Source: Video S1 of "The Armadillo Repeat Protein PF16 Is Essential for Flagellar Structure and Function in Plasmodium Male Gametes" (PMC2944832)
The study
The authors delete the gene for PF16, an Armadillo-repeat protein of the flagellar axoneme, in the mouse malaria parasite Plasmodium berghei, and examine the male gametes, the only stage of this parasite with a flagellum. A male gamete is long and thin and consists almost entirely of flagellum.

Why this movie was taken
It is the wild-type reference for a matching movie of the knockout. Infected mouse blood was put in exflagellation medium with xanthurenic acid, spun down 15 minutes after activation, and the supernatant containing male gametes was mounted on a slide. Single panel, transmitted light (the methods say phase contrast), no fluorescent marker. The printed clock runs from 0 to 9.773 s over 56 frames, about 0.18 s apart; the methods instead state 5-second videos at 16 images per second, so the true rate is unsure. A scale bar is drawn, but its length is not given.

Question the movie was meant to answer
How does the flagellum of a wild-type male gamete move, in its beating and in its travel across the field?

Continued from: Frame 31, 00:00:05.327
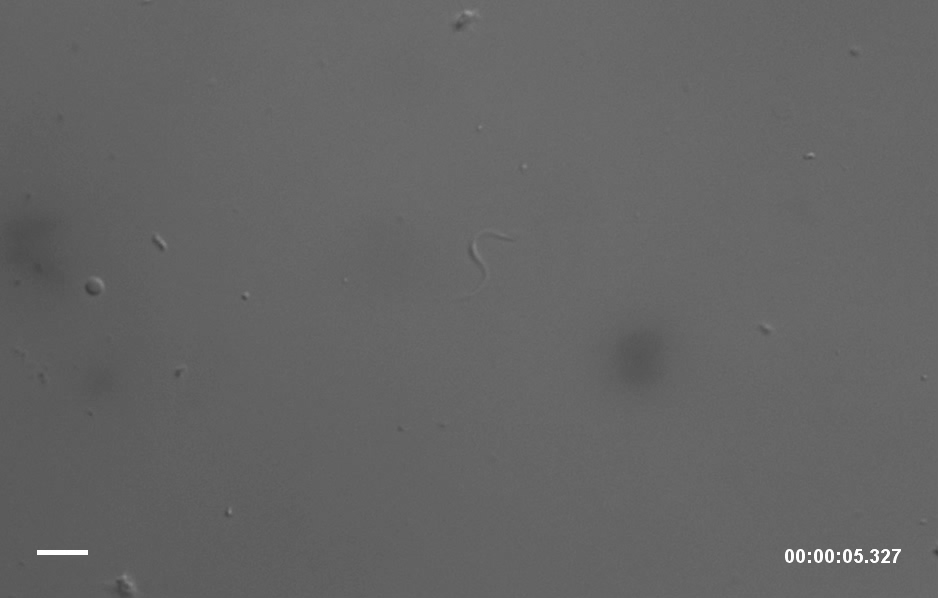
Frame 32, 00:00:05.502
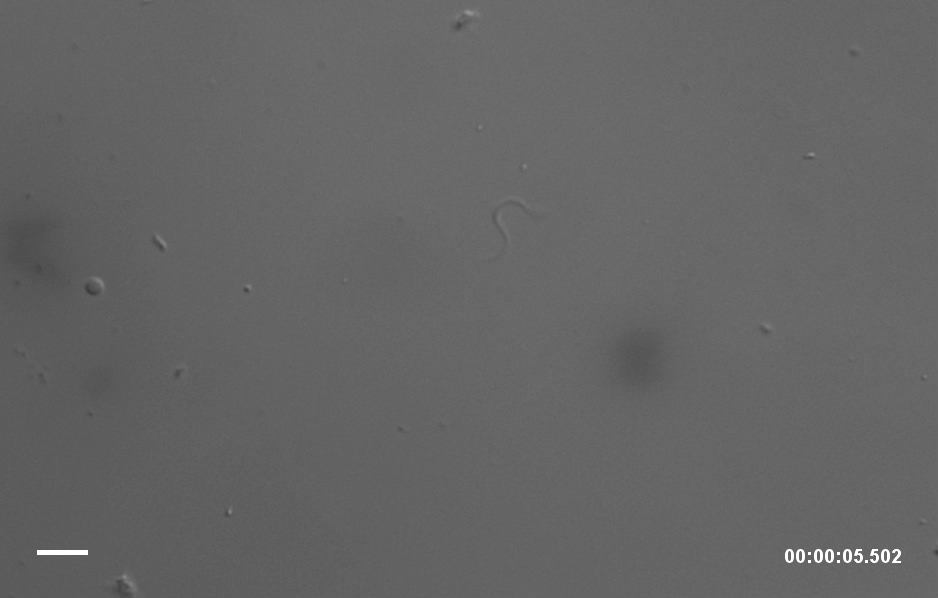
The gamete keeps swimming toward the upper right with its thrust now more evenly balanced. Its leading end advances about 0.7 scale bar and its trailing end about 0.9, so the whole cell moves forward with little of the front swing that marked the last step. The drifting particle moves only about 0.2 bar, so flow contributes little.

The axoneme returns to nearly the same S-shape, with an arch in front and an opposite bend behind. Since viscosity prevents coasting, dyneins probably completed at least one unseen beat, and the step probably falls close to a whole number of beats. The match is not exact: the arch is rounder, and the leading tip now levels out beyond it, perhaps an opposing bend starting ahead. That would fit front-to-rear waves caught slightly later in the cycle, but the faint tip makes this tentative. The body shows at least as strongly as a moment before, so the cell is swimming within the focal plane.

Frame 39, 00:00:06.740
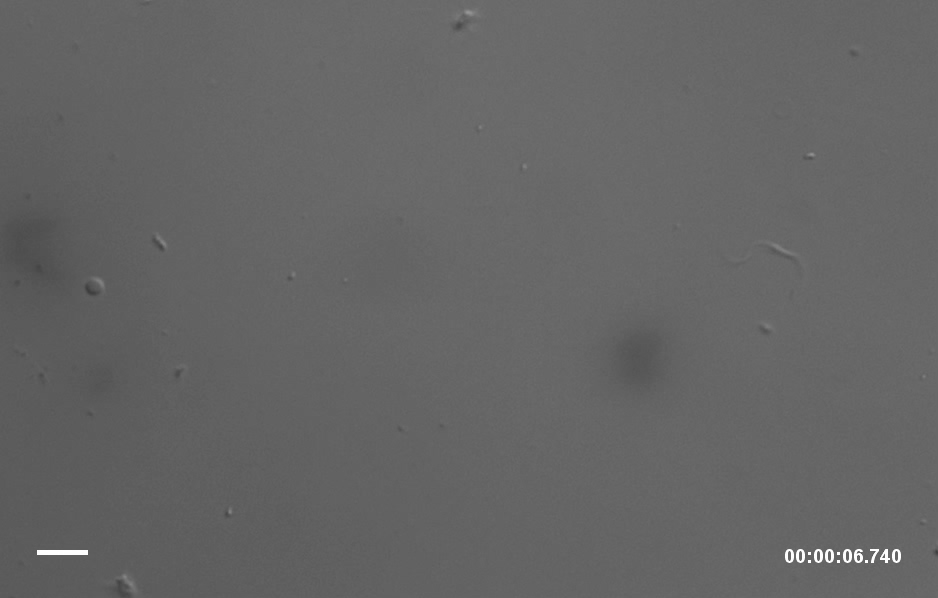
The gamete settles into its longest sustained run so far, travelling about five scale bars, or two body lengths, with both ends advancing almost equally. Its path rises briefly, then curves right and gently downward, which suggests that dyneins on opposite sides now make nearly balanced bends. The drifting particle moves less than one bar, right and slightly upward, so flow supplies no more than about a sixth of the travel.

The tentative opposing bend at the front proves real: it becomes a U while the earlier arch shrinks toward the tail. The U then shifts into the rear half as a new arch forms ahead. A similar sequence follows, ending with a shallow U near the trailing end and a broad front arch.

This repeating order supports front-to-rear waves, but each U also moves forward relative to the slide, so successive views probably show different bends from unseen beats. The apparent 0.5-second repeat, unlike the earlier 0.7 seconds, is likewise no reliable beat period.

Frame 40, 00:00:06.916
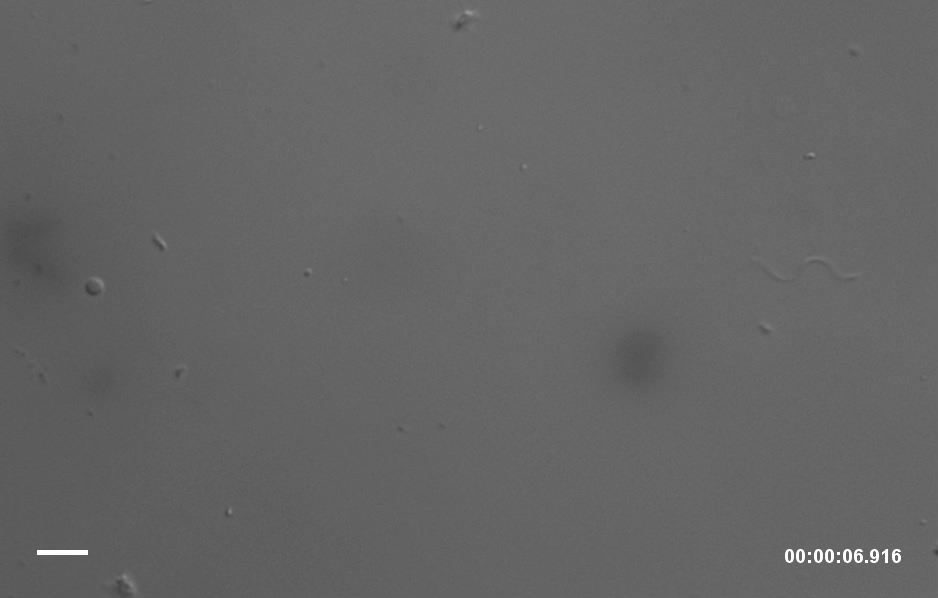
The gamete continues its run to the right, and its axoneme now carries one and a half waves at once: a U in the rear, an arch ahead of it and a new shallow U at the front. Alternating bends of similar size suggest that dyneins on opposite sides are contributing nearly equally, which fits the nearly level heading.

The front bends still fit a rearward wave, as the arch that filled the front now sits farther back with an opposing bend ahead of it. The rear U does not: it is deeper and lies farther from the visible tail tip than before. It is therefore probably a different bend from an unseen beat, unless the tail was previously out of focus.

The leading end gains about 1.5 scale bars, much of it because its faint downward hook unbends; the trailing end gains about two-thirds of a bar. The drifting particle moves about a third of a bar, right and slightly upward, so flow could supply part of this travel.

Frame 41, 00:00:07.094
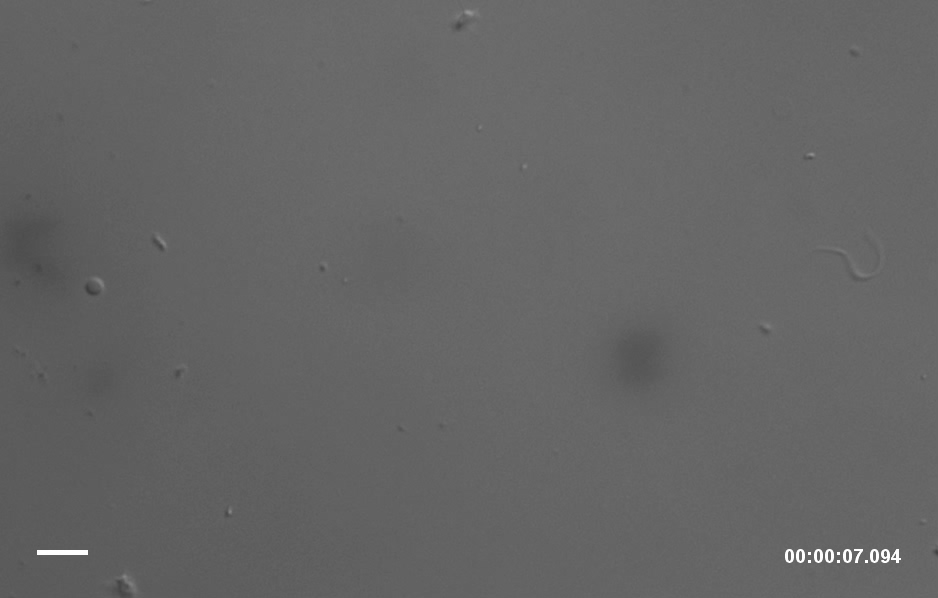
The gamete keeps swimming rightward, probably completing at least one whole unseen beat. Its trailing end advances about 1.1 scale bars, almost to where the arch had been, and the rear U disappears as if it had run off the tail. The arch now shapes the rear, while the shallow front U has become a deep one. Both bends shift only about a quarter bar, similar to the drifting particle, so allowing for flow they seem to hold their place while the cell advances.

Read literally, the cell would be threading itself through bends that do not slip, which a watery medium should not allow. Drag across an axoneme is only about twice the drag along it (PMC8323821), so bends that push a free cell forward should slip back at least as fast as the cell advances. Bends that look still are therefore more likely successors, each having taken the place of the one before. The front-to-rear order remains, but the beat is probably faster than one per step.

The leading end moves almost one bar, mostly upward, and now points toward the top of the field. Dyneins have probably driven more sliding for this bend than for the opposite one, which may begin another turn, but one step cannot separate steering from the beat's sideways swing.

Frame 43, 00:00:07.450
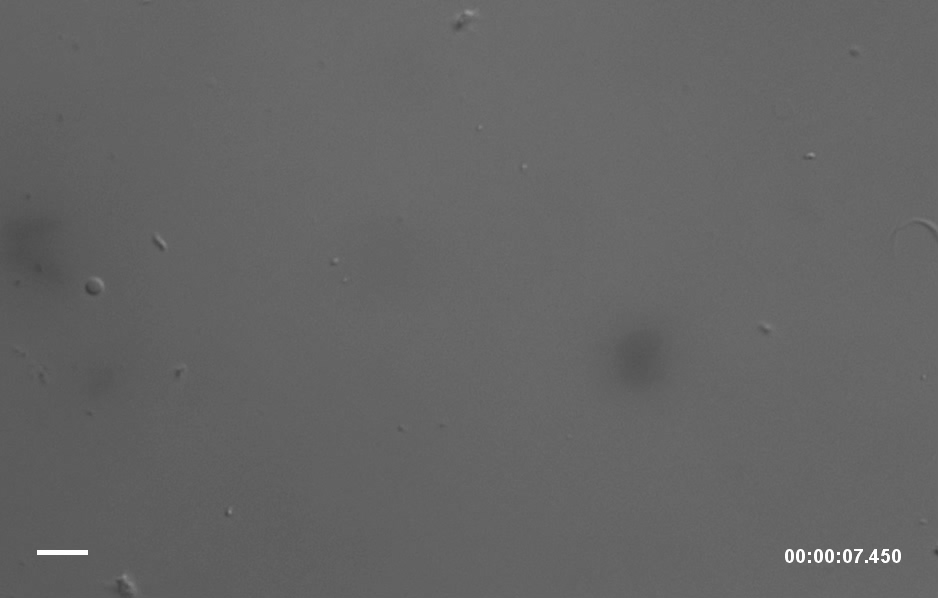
The gamete keeps swimming rightward and carries its leading third or more out of view. Its trailing end advances about 1.7 scale bars, most of it in the second step, while the drifting particle moves only about a third of a bar, so flow cannot explain this travel. The upward swing of the front now looks more like the beat's sideways sweep than the start of a turn, because the leading end next advances to the right by over one bar.

The bends again follow a front-to-rear order. The deep front U becomes shallower and lies in the rear half, having shifted less than half a bar, while a slight arch appears ahead of it. The tail then passes where the U had been, and an arch near the earlier one's position shapes the visible rear. Bends that stay so nearly in place on the slide are again more likely successors from unseen beats than single bends pushing without slip. The order still fits dyneins on opposite sides taking turns, though the front can no longer be checked.

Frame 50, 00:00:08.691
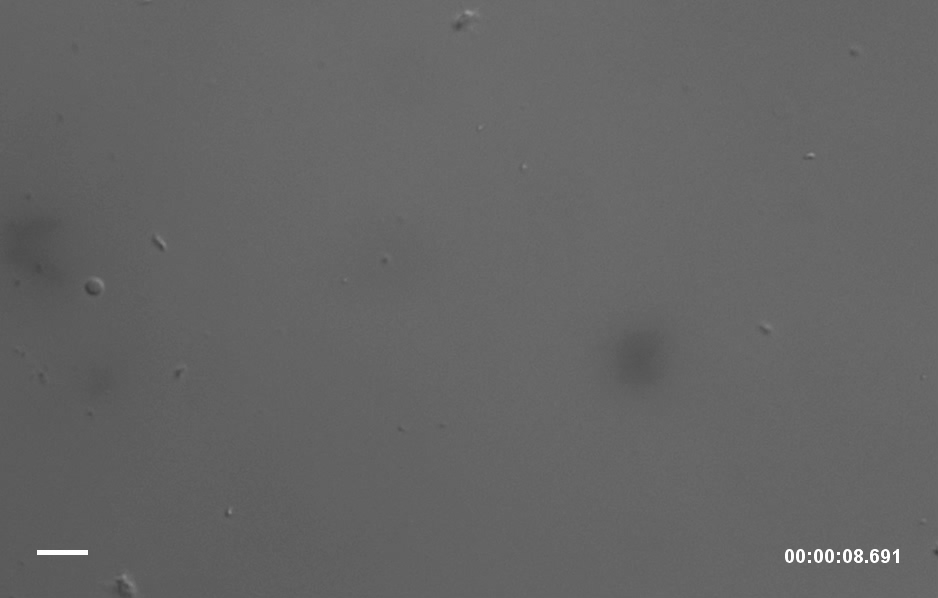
The gamete swims out of view and does not return in the moments examined, so its disappearance marks the end of the evidence, not of the beat. The rear still visible at the edge is gone one step later. To clear the edge, the trailing end needed to advance about 0.9 scale bar, which fits its recent pace, so dynein-driven thrust probably continued at least that far. A tilt out of the focal plane could have hidden the last of the tail, but the earlier heading makes exit likelier.

The drifting particle moves only about 0.1 bar in that step and one bar, almost straight right, over the whole interval, while other particles stay put. This weak flow could not have carried the gamete out. The wild-type cell therefore propels itself for as long as it can be followed, with no lasting loss of motility; its later path and beat are unknown.

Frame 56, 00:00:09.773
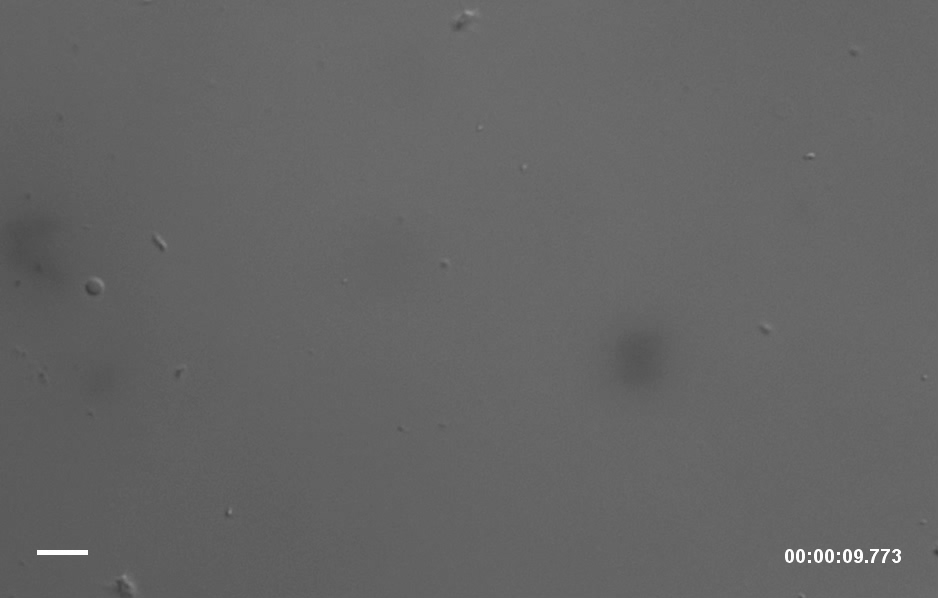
The gamete does not return during this last second, so the system shows no further flagellar activity. Its absence says nothing about whether it is still beating. The drifting particle moves about 1.2 scale bars, almost straight right, at roughly a quarter of the pace the gamete kept during its longest run. Fainter particles in other parts of the field had drifted the same way at a similar pace earlier in the movie, so a weak current is carrying it, and the particles that stay put are probably stuck to the glass. The gamete swam against this current as well as along it, so its speed and turns came mostly from its own axoneme.

Over the whole movie, the wild-type cell bends, steers and makes sustained forward runs, apart from about two seconds when its tail was probably caught. Alternating bends that probably pass from front to rear fit dyneins switching sides in a coordinated way, as an intact central pair would allow. The knockout should be compared on both bending and net travel, since a flagellum can bend without advancing. One cell and coarse sampling leave the exact beat frequency unresolved, and PF16's role cannot be judged from the wild type alone.

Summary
A *Plasmodium berghei* male gamete is essentially a swimming axoneme. Dyneins slide the doublet microtubules, and resistance to sliding turns this into bends that push on viscous medium; in other flagella, the central pair and radial spokes help coordinate the dyneins.

This free wild-type gamete, about 2.5 scale bars long, changed shape throughout its visible swim. It swam four bars leftward by 1.25 s, then curved toward the top of the field (1.25–2.14 s). From about 2.3 to 4.3 s its tail tip stayed within about half a bar while the rest beat, briefly flattened (2.84 s) and swung round, so the rear was probably caught on the glass. Forward travel resumed by 4.44 s, first downward, then curving right. Its longest run, about five bars, lasted from 5.50 to 6.74 s. It continued rightward and left the field soon after 7.45 s. Drifting particles showed a weak rightward current, too slow and too constant in direction to explain this path.

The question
The movie partly answers the question. Travel is clear: one wild-type gamete propels itself, turns through several headings and makes sustained runs, crossing much of the field (0–2.14 s and 4.44–7.45 s) at about 0.6–0.75 bar per step, or 0.25–0.3 body length. Strong bending does not always bring progress, as the turning phase shows (3.02–4.09 s). The beat forms alternating bends, often an S or one and a half waves (0, 4.79 and 6.92 s). From one sample to the next the pattern usually shifts from leading to trailing end, by about a third of a cycle, which makes front-to-rear waves probable. Bends often kept pace with the flow or moved forward on the slide (4.79–5.15 and 6.92–7.45 s), which a wave pushing on watery medium should not do, so more than one beat probably passes per step. By the printed clock that would mean about seven beats per second, against a reported fast beat of about five (PMC4150949). Sixteen images per second would raise this nearly threefold. The printed times step unevenly by milliseconds and are spaced differently in the knockout movie, so they are probably real acquisition times. One cell cannot show variation, nor can it establish PF16's role.

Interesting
First, the gamete switched between forward runs and turning in place (3.0–4.1 s). Its tail stayed put while a current carried a nearby particle about two bars, then moved a whole bar in one step (by 4.44 s), so brief attachment to the glass is the likeliest cause. Unequal bends or an active search for females could also turn a gamete, but would not hold the tail still. High-speed tracking of many gametes in deeper or non-stick chambers would test this.

Second, the axoneme nearly straightened at 2.84 s and bent deeply again at 3.02 s. Its tip-to-tip span was then the longest measured, so it lay mostly in the plane of view and a beat turned edge-on is unlikely. Much of the patchy faintness elsewhere follows the direction in which the body points, an effect of the side-shaded image. Even so, the middle of the body, usually its strongest part, dimmed during the turning phase, so some tilting out of the plane is likely. Fast holographic or multi-plane imaging could show whether the beat is three-dimensional.

Third, the same end appeared to lead, with bends apparently starting there. The gamete may keep a fixed swimming polarity, with waves starting at the basal-body end. I am moderately confident about the leading end but cannot identify the basal body. A basal-body marker, a DNA stain and imaging at several hundred frames per second would settle both.

